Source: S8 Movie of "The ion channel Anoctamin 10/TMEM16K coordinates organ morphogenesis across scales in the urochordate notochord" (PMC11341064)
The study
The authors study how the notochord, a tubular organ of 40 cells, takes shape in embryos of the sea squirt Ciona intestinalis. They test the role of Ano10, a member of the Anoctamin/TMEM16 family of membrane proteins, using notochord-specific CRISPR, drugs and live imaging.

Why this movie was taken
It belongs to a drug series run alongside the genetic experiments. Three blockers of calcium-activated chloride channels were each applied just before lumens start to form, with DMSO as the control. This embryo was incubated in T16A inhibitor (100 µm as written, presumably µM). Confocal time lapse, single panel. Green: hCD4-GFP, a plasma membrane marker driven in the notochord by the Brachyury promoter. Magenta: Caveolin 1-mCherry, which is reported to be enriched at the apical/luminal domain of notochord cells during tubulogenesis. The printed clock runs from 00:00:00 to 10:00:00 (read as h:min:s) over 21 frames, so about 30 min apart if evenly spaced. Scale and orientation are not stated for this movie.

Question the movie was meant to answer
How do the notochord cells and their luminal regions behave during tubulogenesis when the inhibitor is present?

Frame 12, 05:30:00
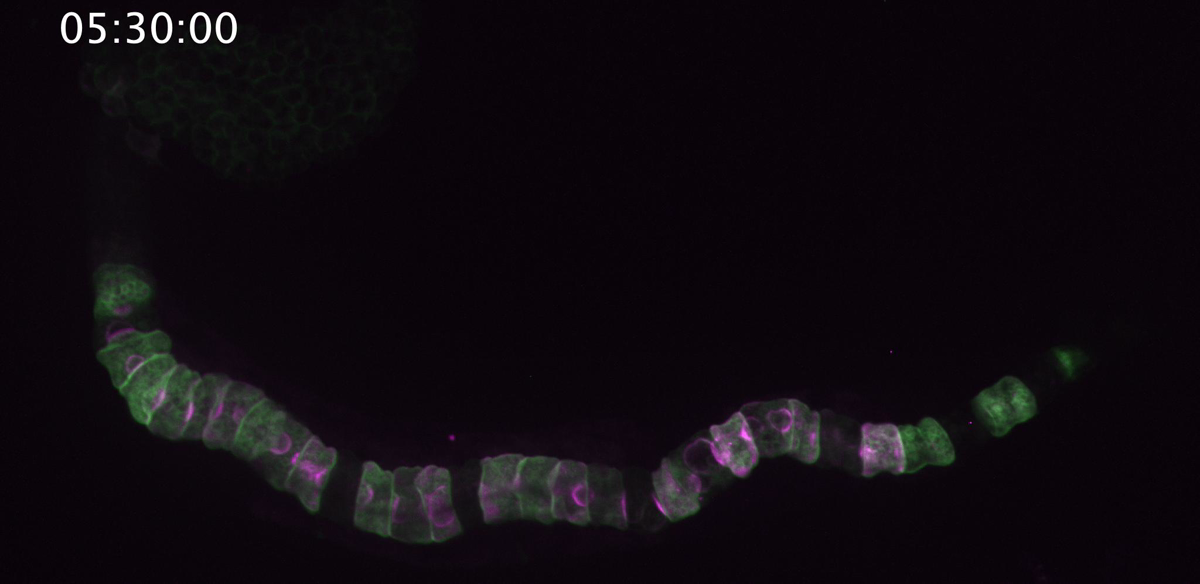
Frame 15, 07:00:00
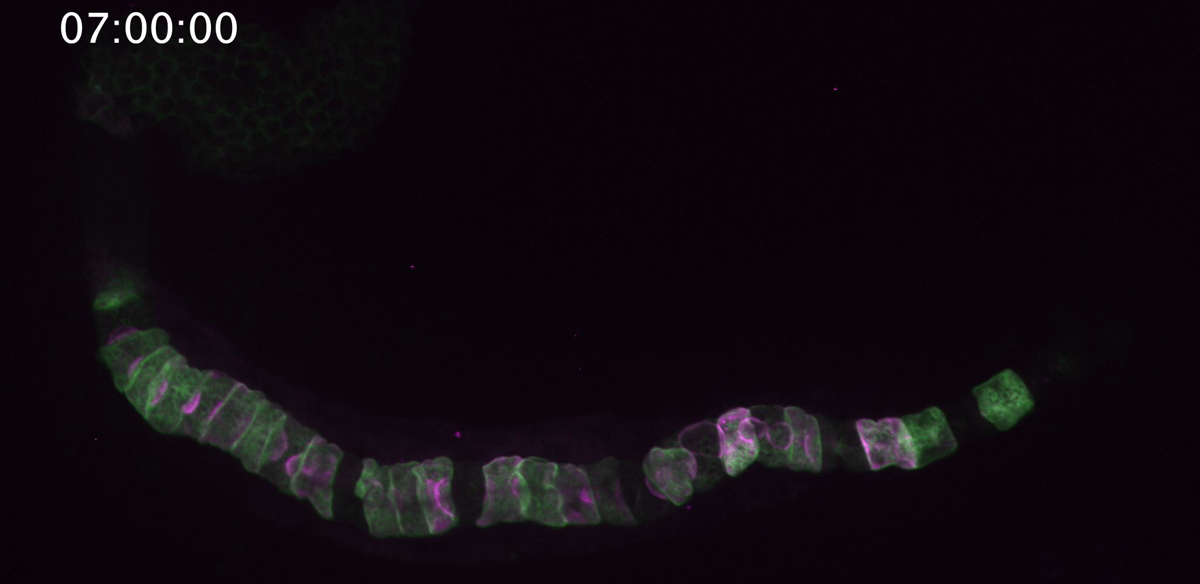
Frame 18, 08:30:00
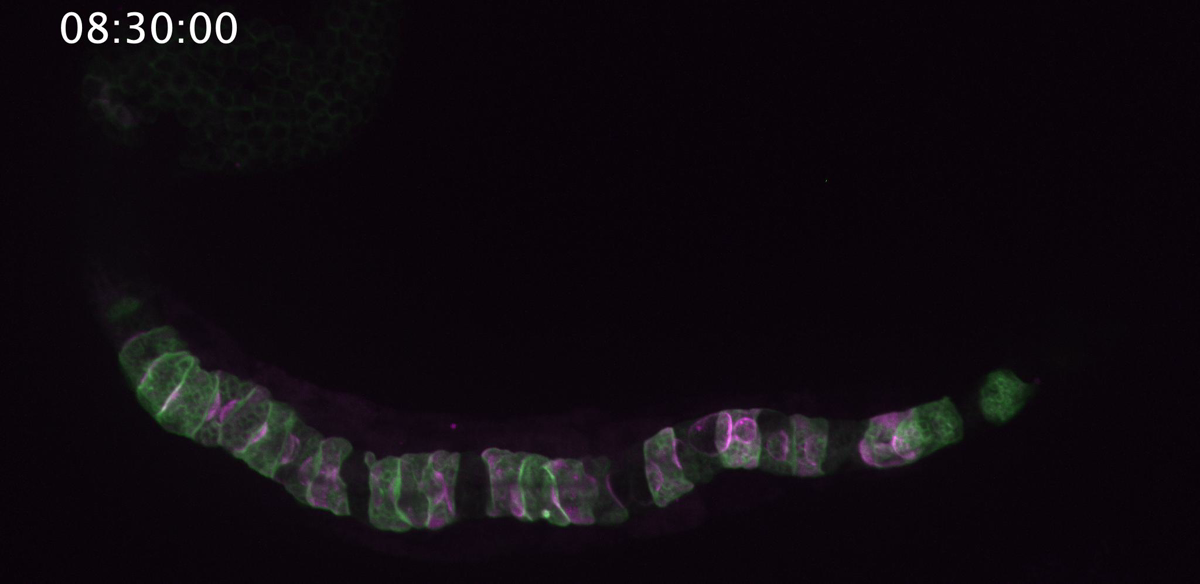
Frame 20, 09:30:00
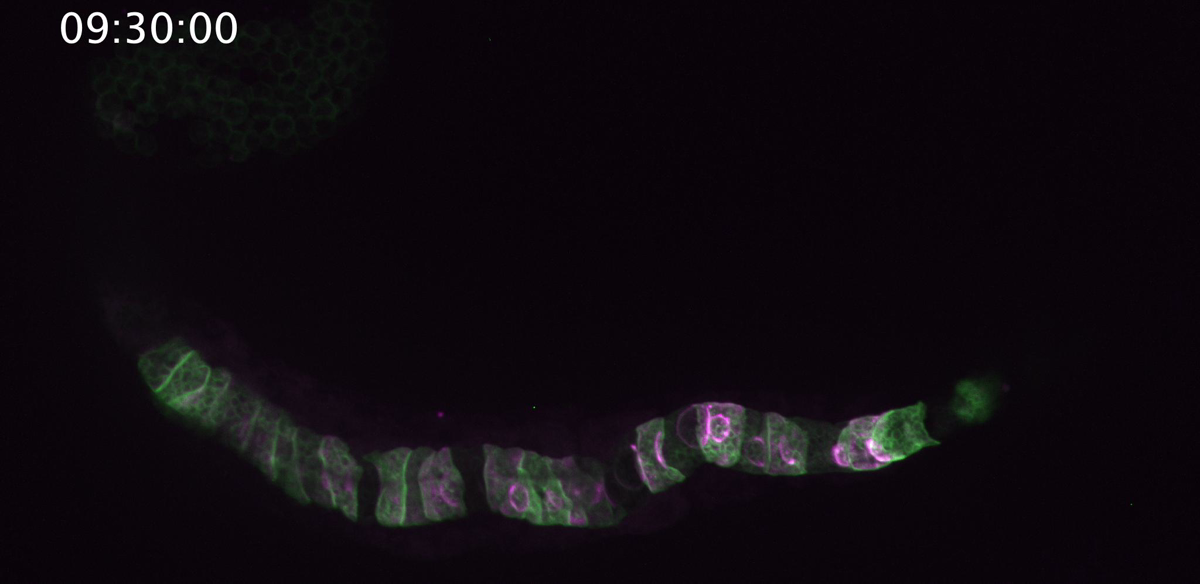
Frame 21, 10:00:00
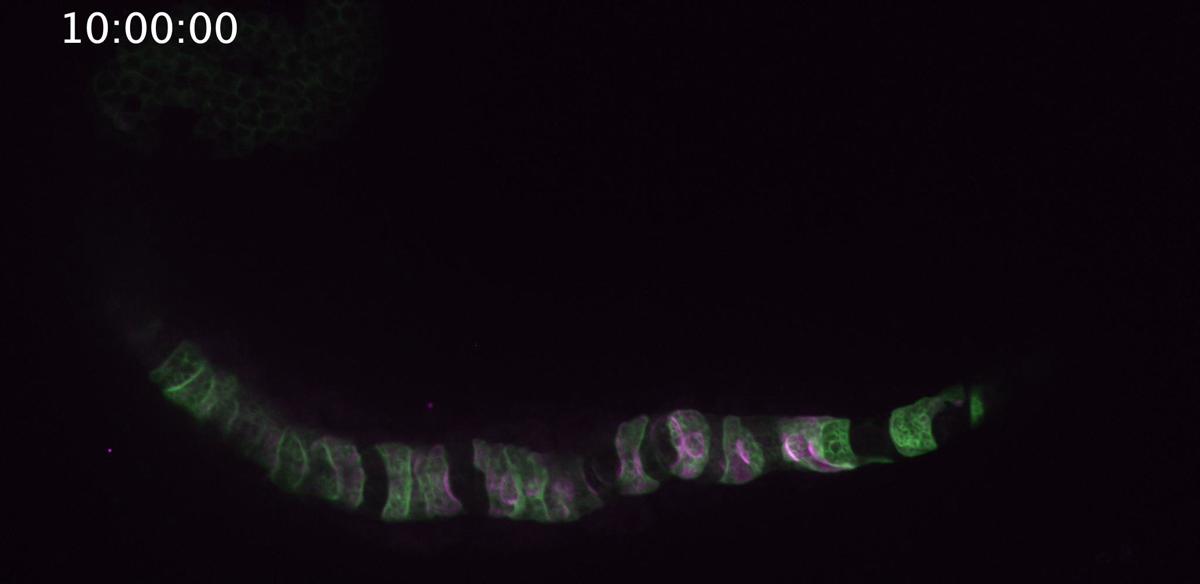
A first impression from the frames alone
Several pockets appear to switch their direction of bulging within about the same hour. Seen: up to about 7 h, caveolin-lined walls at these junctions bulge away from the labelled cells into dim neighbours. Between about 7.30 and 8.30 h (frames 16-18), walls press into the labelled cells: a ring comes to lie inside the bright cell's outline, and the cell before the bend changes from a rounded body with outward crescents to a spool with concave faces. Inference: two cells changing together suggests a shared mechanical change, such as labelled cells softening, dim cells stiffening, pressure equalising or the bend relaxing, and not independent local events. The main alternative is a common roll of the tail, since the bend also flattens over this period and overlap in projection could mimic a shift.

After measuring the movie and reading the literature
Walls around fluid pockets flip from outward to inward
In one drug-treated sea squirt embryo, three of five measured cell walls facing fluid pockets, on two neighbouring notochord cells, went from bulging out to being pushed in within about two hours, though a tilt of the cells may explain part of one of them.

The main test I would have used to rule out a change of view did not hold. I first took the far side of the bright cell's left pocket as fixed. Measured again, it moves too: the pocket shifts as a whole toward the bright cell, by about 16 px, and widens only by about 20% for a time. Tilt of that cell is therefore a live alternative, and only 3D stacks could settle it.

What remains is still a visible change. Pockets in this tissue are normally drawn pressing into the cells on either side. Here, for some hours, walls of two labelled cells cap outward into pockets lying in the dim neighbours. Of five walls that could be scored, three then turn inward: the bright cell's left wall at about 7:00-7:30, and both walls of the cell before the bend at about 8:00-9:00. The curve of the wall itself, which does not depend on my hand-placed corners, also changes sign on these three, though not in every frame. The cell before the bend goes from a lobed to a waisted outline, hard to produce by overlap alone.

Two scored walls do not follow. The next distal bright cell bulges further out over the same frames, and the next proximal cell goes from inward to flat to inward without ever bulging out. The bright cell's right pocket, part of the original claim, could not be scored. One of the three had also been inward earlier, at frames 8-9. So I do not support one shared switch among labelled cells.

The bend relaxes just when the bright cell's pocket shifts, and it changes little when its neighbour follows an hour later. It may contribute to the first and less to the second. A local imbalance between cell and pocket is my inference; pressure, tension and myosin were not measured.

None of five other movies shows the sequence. One NS3728 cell makes outward caps, without a return, and a DMSO cell changes shape in the opposite order. NPPB and Ano10 CRISPR movies were not informative. I claim nothing about the drug or about notochords in general.

The paper shows this embryo in S6B and plots lumen size, curvature and tilt, not bulging direction. The nearest result I opened is transient bulging of a cell contact in C. elegans, where pressure difference was tested. What is left as new is small: an out-to-in change on three walls of two cells in one embryo.

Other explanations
1. Tilt of cell faces or overlap in projection (about 0.3 for B left, more for B right, about 0.15 for A). For: both walls of B's pocket move the same way relative to B's edge while the bend changes; a tilted rim can look like an inner wall. Against: corner-free curvature reverses; A's silhouette is waisted. The deciding test, 3D stacks, cannot be run on this movie.
2. Common roll of the tail (about 0.08). Against: roll about the tail axis cannot reverse an axial bulge; pockets keep their position across the face to within about 0.2 of its length. My earlier far-wall argument is withdrawn.
3. Relaxation of the bend unloading or shifting cells (about 0.35, as a contributor). For: the bend falls about 9-11° between frames 14 and 15-16, when B's pocket shifts. Against: A changes about an hour later with little bend change; D goes the other way.
4. Pocket filling (about 0.25). For: about 20% widening at 15-18. Against: it is transient, and the pocket shifts more than it grows.
5. Late decline or retraction of the embryo (about 0.2). For: strong distal shifts in frames 19-21. Against: main changes begin at 15-18.
6. Delayed normal crawling or tilting (about 0.25). For: DMSO cells also change between spool and lobed. Against: the order is reversed.

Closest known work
Nearest opened: PMC3254656 (passages), two-cell C. elegans: a cell contact goes flat, bulges one way and flattens, with an actomyosin-based pressure difference shown by cell fusion. Same: transient bulging of a wall between cells. Differs: no lumen, no passage through to the opposite curve, and there the cause was tested. PMC11341064 (source, opened): same movie and pockets, reports smaller, more curved, less tilted lumens. PMC13042197 (opened, passages): ascidian notochord preprint; actomyosin in lumen initiation and growth, outward basal blebs when ERM or ECM is perturbed; not apical walls. PMC7661463 (opened, passages): review of notochord polarity, lumen osmotic control and crawling. Search only, not opened: PMC9930133, PMC8329733 (hepatocyte apical bulkheads), PMC9944300 (inverse bleb model). Left as new: the out-to-in change of pocket-facing walls on two notochord cells, in one embryo.

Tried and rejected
Withdrawn: the fixed far wall and the 60% widening; rechecks in checks show the tracker often picked the neighbouring labelled cell. The far and gap values printed in a check have the same fault and are not used. Silhouette solidity: masks leaked, unused. B right: not scorable. A left and A right at frame 20: unreliable; A right at frame 19 fails the corner-free test under jitter. B left at frames 12 and 14, and A right at 14-17, are weak or ambiguous by curvature. DMSO positive control: inward at frames 4 and 8 (-3, -7), weak at 5-7 (P(out) 0.14-0.30), because the lateral edge outshines the pocket wall. NS3728 control: left cap caught at frame 10, right cap missed. Corners were not blinded, and one observer placed them.

